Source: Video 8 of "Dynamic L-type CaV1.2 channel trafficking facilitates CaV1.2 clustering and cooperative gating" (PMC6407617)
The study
The authors express fluorescently tagged CaV1.2 in tsA-201 cells (a human embryonic kidney-derived line), film where the channel is and how it moves inside the cell and near the plasma membrane, and test what the cytoskeleton does in this.

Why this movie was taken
It is one of a set comparing vehicle-treated cells with cells given cytoskeleton drugs. This live cell was treated with 10 µM nocodazole, which depolymerises microtubules; the protocol is 6 h of treatment before imaging. Red is CaV1.2 (pore-forming subunit) fused to tag-RFP, expressed with the accessory subunits β3 and α2δ. Single panel, spinning-disk confocal z stacks (0.5 µm steps) over time, at room temperature; the movie is probably a projection of each stack, but this is not stated for this file. The printed clock runs from 0 to 238 s over 120 frames, about 2 s apart. Scale bar 10 µm.

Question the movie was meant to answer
How do the CaV1.2-containing structures inside the cell behave over time when microtubules have been depolymerised?

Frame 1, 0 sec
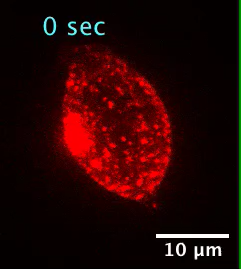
CaV1.2 is a multi-pass membrane protein, so this tsA-201 cell must make it in the ER, assemble it with β3 and α2δ, and send it through the Golgi in membrane carriers to the surface. Channels retrieved from the surface enter endosomes, which can recycle or degrade them. In other cells, kinesin and dynein pull such carriers over micrometres along microtubules, while actin and myosins support shorter movements, mainly near the cortex. Nocodazole removes the microtubule tracks, so the test is whether channel-bearing structures still make long, directed runs or only jiggle and drift locally.

At the start, the cell holds tag-RFP-tagged CaV1.2 in many separate puncta, mostly around 0.5–1 µm, through the interior and crowded along the periphery. They are probably vesicles, endosomes or clusters of them; those at the edge could lie in the membrane or just beneath it. One saturated mass, roughly 4 by 6 µm, sits against one side. It could be overexpressed channel in ER or Golgi, or an aggregate; nocodazole typically scatters the Golgi into ministacks, so I would not assume an intact Golgi. The sparser central region may overlie the nucleus. Microtubules are unlabelled, so their loss is inferred from the treatment, and one frame cannot reveal motility.

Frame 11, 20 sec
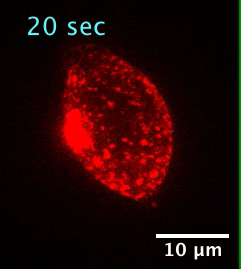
The larger CaV1.2-bearing compartments are staying in place and jiggling rather than travelling. Those that can be followed, including the bright ones around the sparse central region and near the lower periphery, shift by only about 0.3 µm or less in 20 s and keep their positions relative to one another. In other cells, a carrier pulled steadily by kinesin or dynein would cover several micrometres in this time, even slowed at room temperature. Such small steps fit compartments without tracks, held by cytoplasmic crowding, actin or membrane tethers, and perhaps nudged by actomyosin. Large endosomes often pause in untreated cells too, so the vehicle control is needed to assign this to nocodazole.

Smaller, dimmer puncta change pattern more, but I cannot follow them individually; they may move locally, change depth or drop below detection. The saturated mass stays against the same side with a slightly altered outline, and no carrier can be seen clearly leaving it.

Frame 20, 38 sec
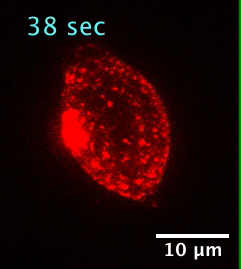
The CaV1.2-bearing compartments are still confined, so after 38 s I see no clear long-range run. The bright punctum in the upper centre has barely moved, and most larger ones near the lower edge have shifted by only about 0.2–0.4 µm. Part of this is shared: both flanks of the cell and the saturated mass shift gradually the same way by roughly 0.3 µm, through slight movement of the cell or stage, so the organelles' own travel is probably smaller still.

Movement is not purely shared, however. One punctum below the centre shifts slightly the opposite way, and the cluster beside the sparse region rearranges from a loose, ring-like group into a more linear one. These compartments therefore seem to sit in a mobile cytoplasm, where actomyosin forces or thermal motion could jostle them locally; tethering or contact between them is possible, but fusion cannot be told from overlap in depth. The mass's inner margin is reshaped, without a clear departing carrier.

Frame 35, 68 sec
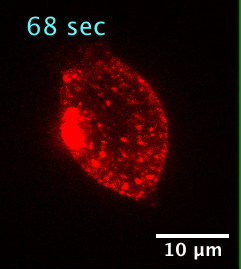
The CaV1.2-bearing compartments remain caged: over another 30 s, enough for a motor-driven carrier to cross much of this cell, none of those I can follow makes a directed run. The bright punctum in the upper centre and the one below centre each shift by about 0.3 µm, matching the shift of the opposite flank, so they mostly ride with the cell or stage.

Small independent movements remain. A large punctum near the lower periphery shifts about 0.2 µm the opposite way, and two bright ones below the mass draw slightly closer but stay separate. Neighbours therefore are not locked in a rigid gel; their surroundings probably yield locally, through thermal agitation or actomyosin, without carrying them far.

The saturated mass has narrowed along its inner margin and looks more two-lobed, hinting that it is several packed compartments rather than one solid aggregate. Bleaching or a change in depth could also do this, and I see no carrier leaving it.

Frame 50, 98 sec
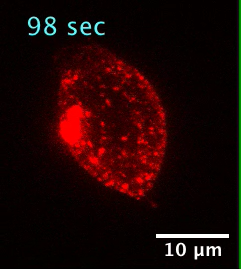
The larger CaV1.2-bearing compartments remain confined, but the cell around them is reshaping. The bright puncta in the upper centre and below centre stay within about 0.2 µm of where they were, while two below the mass shift together by roughly 0.4–0.6 µm. Coordinated displacement of neighbours suggests that the surrounding cytoplasm is moving them, rather than individual motors.

The saturated mass reorganises mostly between about 74 and 84 s: the inner margin of its upper lobe bulges inward by about 1 µm, over the place where a small punctum had lain. This strengthens the case for packed, deformable compartments, although a change in depth could contribute. Its lower end fades into separate small spots, which bleaching could explain, and no departing carrier is distinguishable.

At the upper end, a dim rim with few bright puncta has been present from the start. Its outer shoulder now pushes out by roughly 0.5–1 µm, mostly by 84 s, while its tip stays put, as a bleb or thin protrusion carrying CaV1.2 in its membrane would. In other cells, microtubule loss releases GEF-H1, which activates RhoA and contraction (PMC7399486), and nocodazole-treated T cells bleb through RhoA/ROCK signalling (PMC2808253). That could drive both changes here, but contractility is not measured.

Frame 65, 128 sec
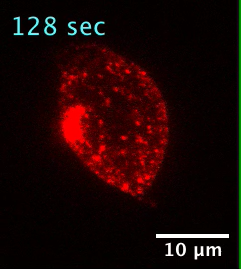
The CaV1.2-bearing compartments still travel nowhere: after more than two minutes, the isolated punctum below centre is within about 0.1 µm of its place at 98 s. Persistent confinement fits lost microtubule tracks, though the vehicle control is still needed. The two puncta below the mass shift together again, inward by 0.3–0.5 µm, and the mass's outer edge moves the same way by about 0.3 µm, as if the cytoplasm on that flank were being pulled or squeezed as a unit, perhaps by cortical actomyosin.

Local rearrangement is strongest in the cluster near the protrusion's base. Its puncta line up into a short bar by about 108 s, then spread into an arc of separate spots, so they were probably neighbouring compartments rather than one fused body.

The mass becomes crescent-shaped by about 118 s as its upper end extends inward, where a small punctum had lain alongside. That punctum may have touched, fused or merely overlapped in depth. The protrusion has largely stopped expanding and remains poor in bright puncta.

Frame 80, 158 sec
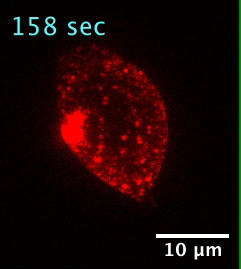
The followable CaV1.2-bearing compartments are still caged, with no directed run through 158 s. The isolated punctum below centre and its nearest bright neighbours toward the far flank stay within about 0.1 µm, while the lower of the two puncta below the mass shifts about 0.3 µm toward the lower periphery. The bright upper-centre punctum followed since the start lengthens by about 136–144 s and then resolves into two spots about 0.6 µm apart. These are probably vesicles that had overlapped and are changing angle or separation, though fission cannot be excluded.

The saturated mass loses its crescent shape. A notch forms on its outer side by about 144 s, then its upper end draws back by about 0.6 µm, mostly after 148 s, leaving two compact lobes. Repeated remodelling without displacement supports clustered, deformable compartments, possibly squeezed by actomyosin. I see no carrier leaving it.

The cluster at the protrusion's base has become looser and dimmer, while several small, faint puncta now lie within the protrusion. Cytoplasm may be carrying vesicles into it, but changes in depth could also reveal them, and I cannot trace their origin.

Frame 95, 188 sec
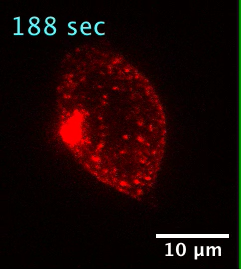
The CaV1.2-bearing compartments remain caged through 188 s, but the cell's interior and edge now shift in opposite directions. The isolated punctum below centre and several bright neighbours drift gradually toward the far flank by about 0.2–0.4 µm, while that flank draws inward by about 0.2 µm and puncta along the lower periphery shift the other way by about 0.3–0.5 µm. Whole-cell or stage drift alone cannot explain this. Slight rotation of the cell contents, or cytoplasm displaced by a contracting cortex, could; the group movement argues against individual motors pulling each compartment.

The paired spots above centre separate further, from about 0.6 to 0.85 µm, with no clear run by either. The upper of the two puncta below the saturated mass is now a slanted bar more than 1 µm long, probably neighbours packed together, though a tubule is possible. The mass loses its two-lobed outline after about 172 s, becoming a tapered wedge in place, again without a distinguishable departing carrier.

The protrusion's shoulder draws back by roughly 0.3–0.5 µm while the flank below it hardly moves, and it still holds several faint puncta. Blebs typically retract when an actomyosin cortex reassembles under the membrane, so this supports a bleb, although neither actin nor myosin is visible.

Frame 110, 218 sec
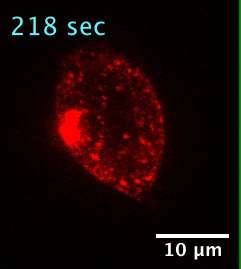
The CaV1.2-bearing compartments stay caged through 218 s, and confinement varies between neighbours. The isolated punctum below centre stays within about 0.1 µm, while a separate punctum just above the paired spots shifts sideways by about 0.4–0.5 µm, mostly around 192–200 s, then stays near its new place, looking dimmer and more elongated. A brief hop fits a compartment slipping within its cage, or a short actin-based push, better than sustained motor transport; a change in depth or an overlapping neighbour is also possible. Of the pair itself, the lower spot becomes dim and drawn out, but neither travels away.

The slanted bar below the mass breaks into separate spots by about 204 s, favouring packed neighbours over the tubule I had allowed for.

The saturated mass regains two lobes in place. Small spots line up beside its upper inner corner, and from about 204 to 218 s a thin point roughly 1 µm long extends there toward the interior. It could be a membrane tubule, which local actin forces might draw out without microtubules, or small compartments abutting the mass. No carrier visibly detaches.

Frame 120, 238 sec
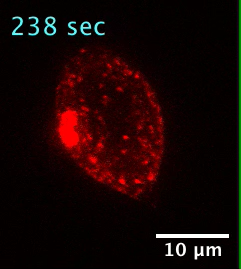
The larger CaV1.2-bearing compartments remain caged to the end. The isolated punctum below centre and the one that had hopped each move less than about 0.2 µm, while the bright punctum below the mass shifts about 0.5 µm toward the lower periphery, a local displacement rather than a run. The pair near the upper centre briefly joins into a thin line about 1.5 µm long at 222–228 s; by 236 s only its upper spot is bright. That could be a short membrane tubule, or small compartments passing through different depths.

The mass's pointed extension breaks up: by about 224 s its tip resolves into small spots, and the upper lobe then draws back by about 0.7 µm, leaving them beside it across a dim gap. A tubule could have pinched off a carrier, but abutting compartments left behind by the retracting mass fit better, since these spots stay nearby and were lined up there earlier.

Across 238 s, this cell's channel-bearing organelles jostle, creep, regroup and deform, with no followable long-range run. That fits loss of microtubule tracks. In fibroblasts, blocking myosin-II cuts small-scale vesicle motion at least several-fold (PMC6125338), so actomyosin probably contributes to what remains, alongside thermal agitation. Small, dim carriers could have escaped tracking.

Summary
CaV1.2 is made in the ER, reaches the surface through the Golgi and can be retrieved into endosomes; in many cells, motors move such carriers along microtubules. After nocodazole, this tsA-201 cell still holds the channel in many interior and peripheral puncta, probably vesicles or endosomes, plus one saturated mass. The followable puncta stay caged from 0 to 238 s: the isolated one below centre ends about 0.4 µm from its start. The largest displacement followed is slow creep, about 1.5 µm in all, by the upper of two puncta below the mass. The upper-centre punctum resolves into a pair by about 150 s, and a neighbour just above it hops 0.4–0.5 µm around 192–200 s.

The mass remodels in place: its upper lobe bulges inward at 74–84 s, it becomes a crescent by 118 s, splits into two lobes by 158 s, tapers to a wedge by 188 s and regains two lobes by 218 s. The dim upper rim pushes its shoulder out, mostly by 84 s, then draws it back, clearly by 180 s. Group shifts, including opposite movement of interior and edge by 188 s, suggest that cytoplasmic or cortical forces, probably actomyosin, move organelles together. Overall dimming is probably bleaching.

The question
In this cell, the larger CaV1.2-bearing structures jiggle, make occasional short hops, regroup and deform, but none that can be followed makes a long directed run. The frames at 0, 38, 128, 188 and 238 s show this best: the isolated punctum below centre keeps nearly the same place, and the mass remains on one side. The authors' vehicle-treated cell differs: some of its puncta make straight runs of about 2 µm within 10 s, and a trackable punctum typically moves 0.4 µm in 20 s there against 0.27 µm here. In their cell given nocodazole plus cytochalasin D it is only about 0.1 µm, so much of the residual movement here probably depends on actin. The movie answers the question mostly, with limits: each condition is one cell, the cells differ in shape and brightness, and microtubule loss is not shown. At 2 s intervals, small dim carriers could have been missed, and in a probable projection movement in depth is hidden.

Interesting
1. The saturated mass stays single and changes shape. Its saturated area shrinks by 238 s, but bleaching explains that: allowing for the dimming, it keeps about 17–20 µm². Nocodazole usually breaks up the Golgi ribbon (PMC3605407), and aggresomes form by transport along microtubules (PMC4058076), so this may be packed ER or a body formed before treatment; the vehicle-treated cell has bright masses too. Deformable compartments are moderately likely. ER, Golgi and aggresome markers, with FRAP at unsaturated exposure, would test this.

2. Both flanks of the cell shift the same way by roughly 1 µm from 0 to 238 s, while the isolated punctum does not follow and puncta near the mass do. The edge and its nearby cytoplasm may be moving over an interior anchored to the nucleus or substrate. I am fairly sure of the mismatch, less of its cause. Nuclear and membrane labels with fiducial beads, with or without a ROCK inhibitor, would help.

3. The upper rim starts poor in bright puncta, widens, gains several faint ones from about 144 s, and then its shoulder retracts. Organelles might enter after cytoplasm fills a bleb. My confidence in the outward and inward movement is moderate, and in organelle entry low, because depth changes could explain it. Faster volumetric imaging with membrane and actin markers would decide.

